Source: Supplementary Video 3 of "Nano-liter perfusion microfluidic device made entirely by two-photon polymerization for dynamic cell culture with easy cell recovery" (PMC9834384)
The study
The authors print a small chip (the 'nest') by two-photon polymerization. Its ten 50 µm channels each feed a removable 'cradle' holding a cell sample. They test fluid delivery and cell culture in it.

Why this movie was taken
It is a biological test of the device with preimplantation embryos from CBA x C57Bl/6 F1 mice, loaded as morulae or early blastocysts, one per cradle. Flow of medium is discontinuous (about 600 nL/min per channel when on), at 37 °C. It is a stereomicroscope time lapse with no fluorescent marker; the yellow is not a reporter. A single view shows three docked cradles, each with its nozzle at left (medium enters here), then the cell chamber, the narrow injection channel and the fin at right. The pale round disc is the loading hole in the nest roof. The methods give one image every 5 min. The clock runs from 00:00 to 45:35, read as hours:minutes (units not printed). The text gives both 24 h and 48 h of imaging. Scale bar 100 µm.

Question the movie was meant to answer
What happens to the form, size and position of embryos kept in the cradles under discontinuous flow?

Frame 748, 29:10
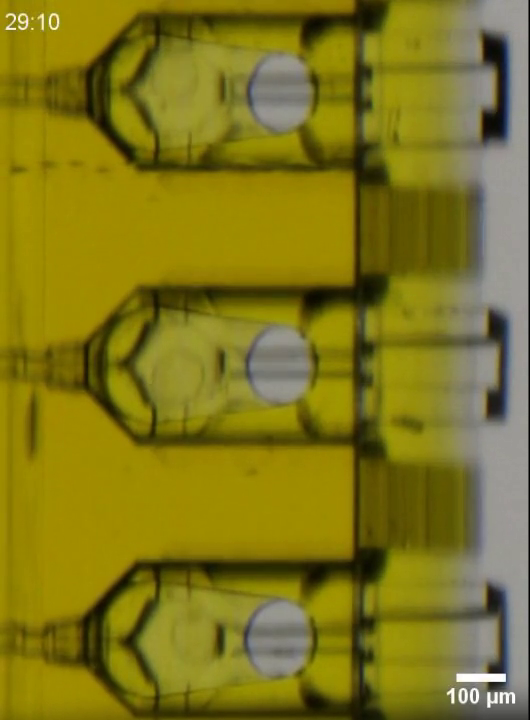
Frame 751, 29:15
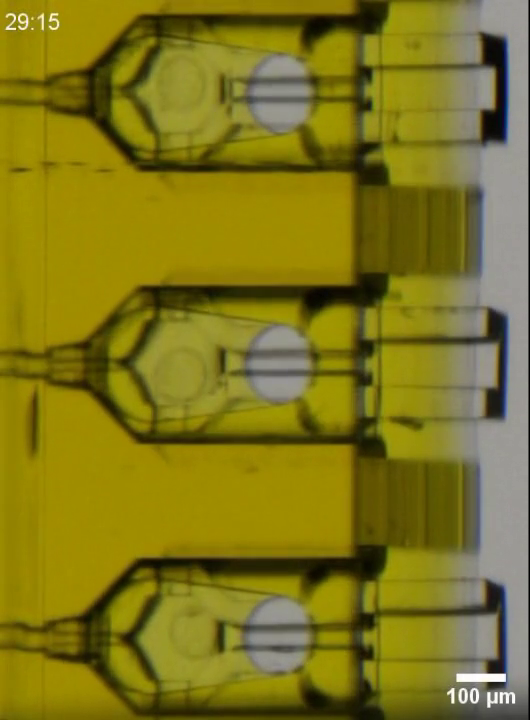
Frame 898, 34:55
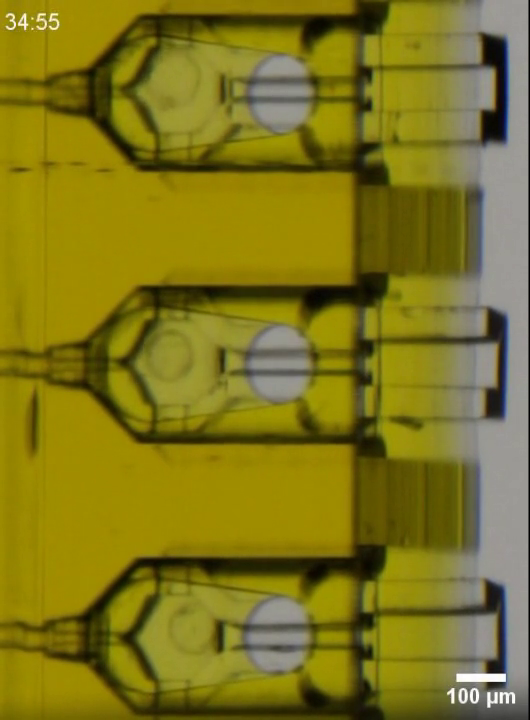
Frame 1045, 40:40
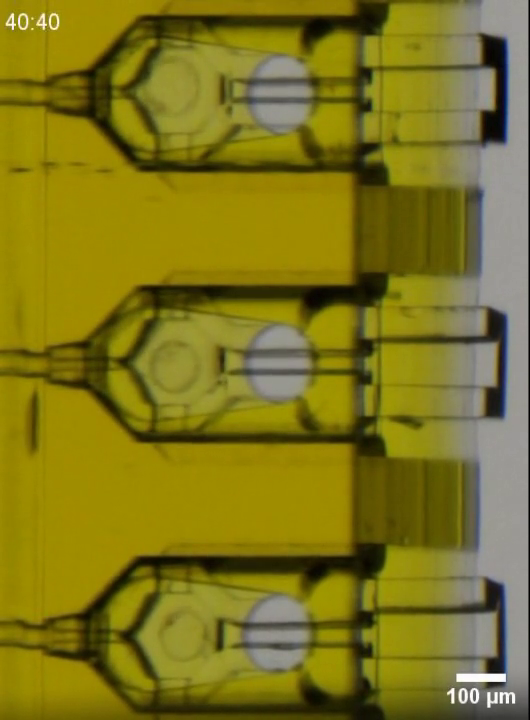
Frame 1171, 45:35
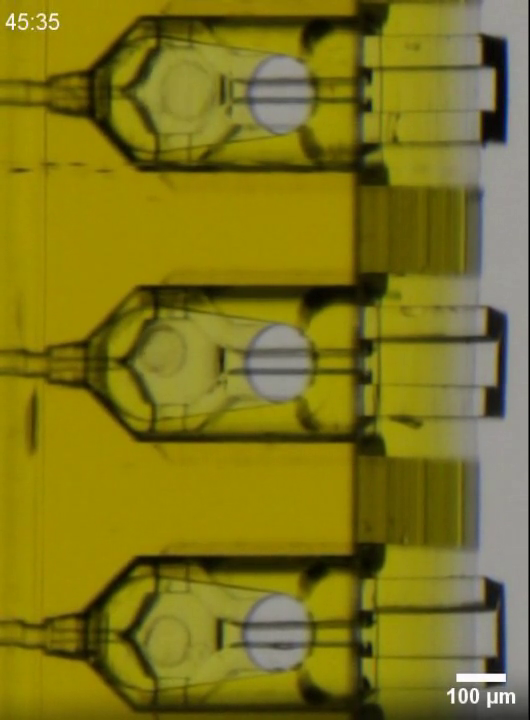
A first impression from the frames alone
Bulge that becomes a separate pale vesicle: small-gap hatching, extruded cell or debris. Earlier close viewing: dense material and a small bulge appear from about 38:20-39:00, a thin strand reaches toward the channel at about 41:20-42:50, and a vesicle about 25 µm wide sits outside the outline by 43:40-45:35. The contact sheets show specks on this side at 40:20-40:40, but the vesicle is near their resolution limit. Trophectoderm herniating through a narrow zona gap would give this sequence. So would a shed cell or a particle caught at the channel mouth. If it is herniation, its position opposite the probable inner cell mass would suggest a mural exit site.

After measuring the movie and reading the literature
One mouse embryo probably starts hatching
Late in the movie one of three mouse embryos gains a small, thin-walled blister, about a third of its width, which is still beside it in a later flow test and is most likely, though not provably, the start of hatching from its shell.

One of three embryos, the lower one, gains an outgrowth. Dense material gathers on its channel-facing rim by about 38:20, a small bulge shows at about 39:00-40:50, and from about 41:30 a round, pale, walled body lies beside the rim to the end. It is about 33 µm across; the embryo is about 94 µm. It survives averaging, and was not seen when the embryo was clear of the channel at 711-727 or earlier. Its onset cannot be dated, because contact with the channel alone gives the same shading.

Whether it belongs to the embryo is less certain. What would decide it, zona label, nuclear stain and membrane continuity, cannot be tested here. The reader's rotation test is undecided. Patch and strand drift together (0.77, 52 frames), but short steps do not agree and the strand follows the channel mouth more closely (0.84). When the embryo jumps, the tracked body usually moves much less, for example 1 px against 10, although displacements over all pairs correlate at about 0.55. The fixed channel bar beside the template, a slack tether, or independence could each explain this.

Video 4 shows the same cradle later and favours attachment. The embryo moves about 71 µm when flow is switched. In 2 of 5 flow-off periods the body is seen outside the outline, both times against the embryo and not at the mouth: lower right once, upper right once. It emerges from over the disc as flow stops and is over it again after flow starts. In the other 3 periods a ring or darker sector over the disc may be the body or the embryo's own cells. Rows 1-3 show no such body by eye, though a simple darkness score could not tell the rows apart. It is the same embryo, so this is no independent repeat.

Early hatching through a small gap is the best explanation (about 70%); a cell stuck to the outside (20%) and loose debris (8%) remain. 'Separate vesicle' is not shown. A mural exit is inference: the dark patch lies about 145-150 degrees away but is not proved to be inner cell mass.

The paper mentions hatching blastocysts without saying which, and Fig 8 omits this cradle. Small-gap hatching is well described in cultured mouse blastocysts, including exit opposite the inner cell mass. That the channel mouth chose the site is only an idea from one embryo. The feature is real; its likely meaning is ordinary.

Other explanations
1. Extruded or dead cell or fragment stuck to the outside: about 20%. For: would also lie against the embryo; texture inside at 1161-1173. Against: not seen while the embryo was clear of the channel at 711-727 and earlier. 
2. Loose cell or debris, first caught by the channel mouth, then free in the chamber: about 8%. For: it starts by the mouth; it moves less than the embryo in most main-movie jumps; its strand follows the mouth direction; a loose blob exists in the upper cradle. Against: after the 71 µm shift it lies against the embryo rather than at the mouth in both off periods where it is seen outside (2 of 2). 
3. Optical or compression artefact: about 2%. Against: present in averages, in a second recording and at two places in the chamber.

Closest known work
Nearest: PMC5383253 (opened, passages): '8'-shaped hatching of mouse blastocysts through openings of 25 µm or less, time lapse, near or far from the inner cell mass. Same: small-gap blister; differs: no perfusion, stained, 104 embryos. 
PMC4682972 (opened, passages): '8'-shaped small-opening hatching in 24.4% and 20.4% of cultured groups versus 0.8% in vivo; about 3% complete. 
PMC11839805 (opened, passages): 15.6% hatch opposite the inner cell mass. 
PMC7015891 (opened, passages): hatch sites not random, 1,827 blastocysts. 
PMC11475506 (opened, passages): hatching in a microfluidic device at rates like drops. 
PMC11674278 (abstract only): dynamic microfluidic culture. 
Left as new: nothing established; only the untested idea that the channel mouth set the site.

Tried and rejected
First circle tracker locked onto the wall, replaced. Patch-strand angles for all frames from 1053 gave -0.40 because picks jump as the patch fades; the restriction to 997-1099 was chosen after seeing this. Onset by corner intensity failed. Step test in the main movie went mostly against rigid attachment, and the Video 4 zone score failed to separate rows. One script failed on a missing file. My earlier wording that the body was carried through five flow cycles was too strong: it is seen outside in 2 of 5.

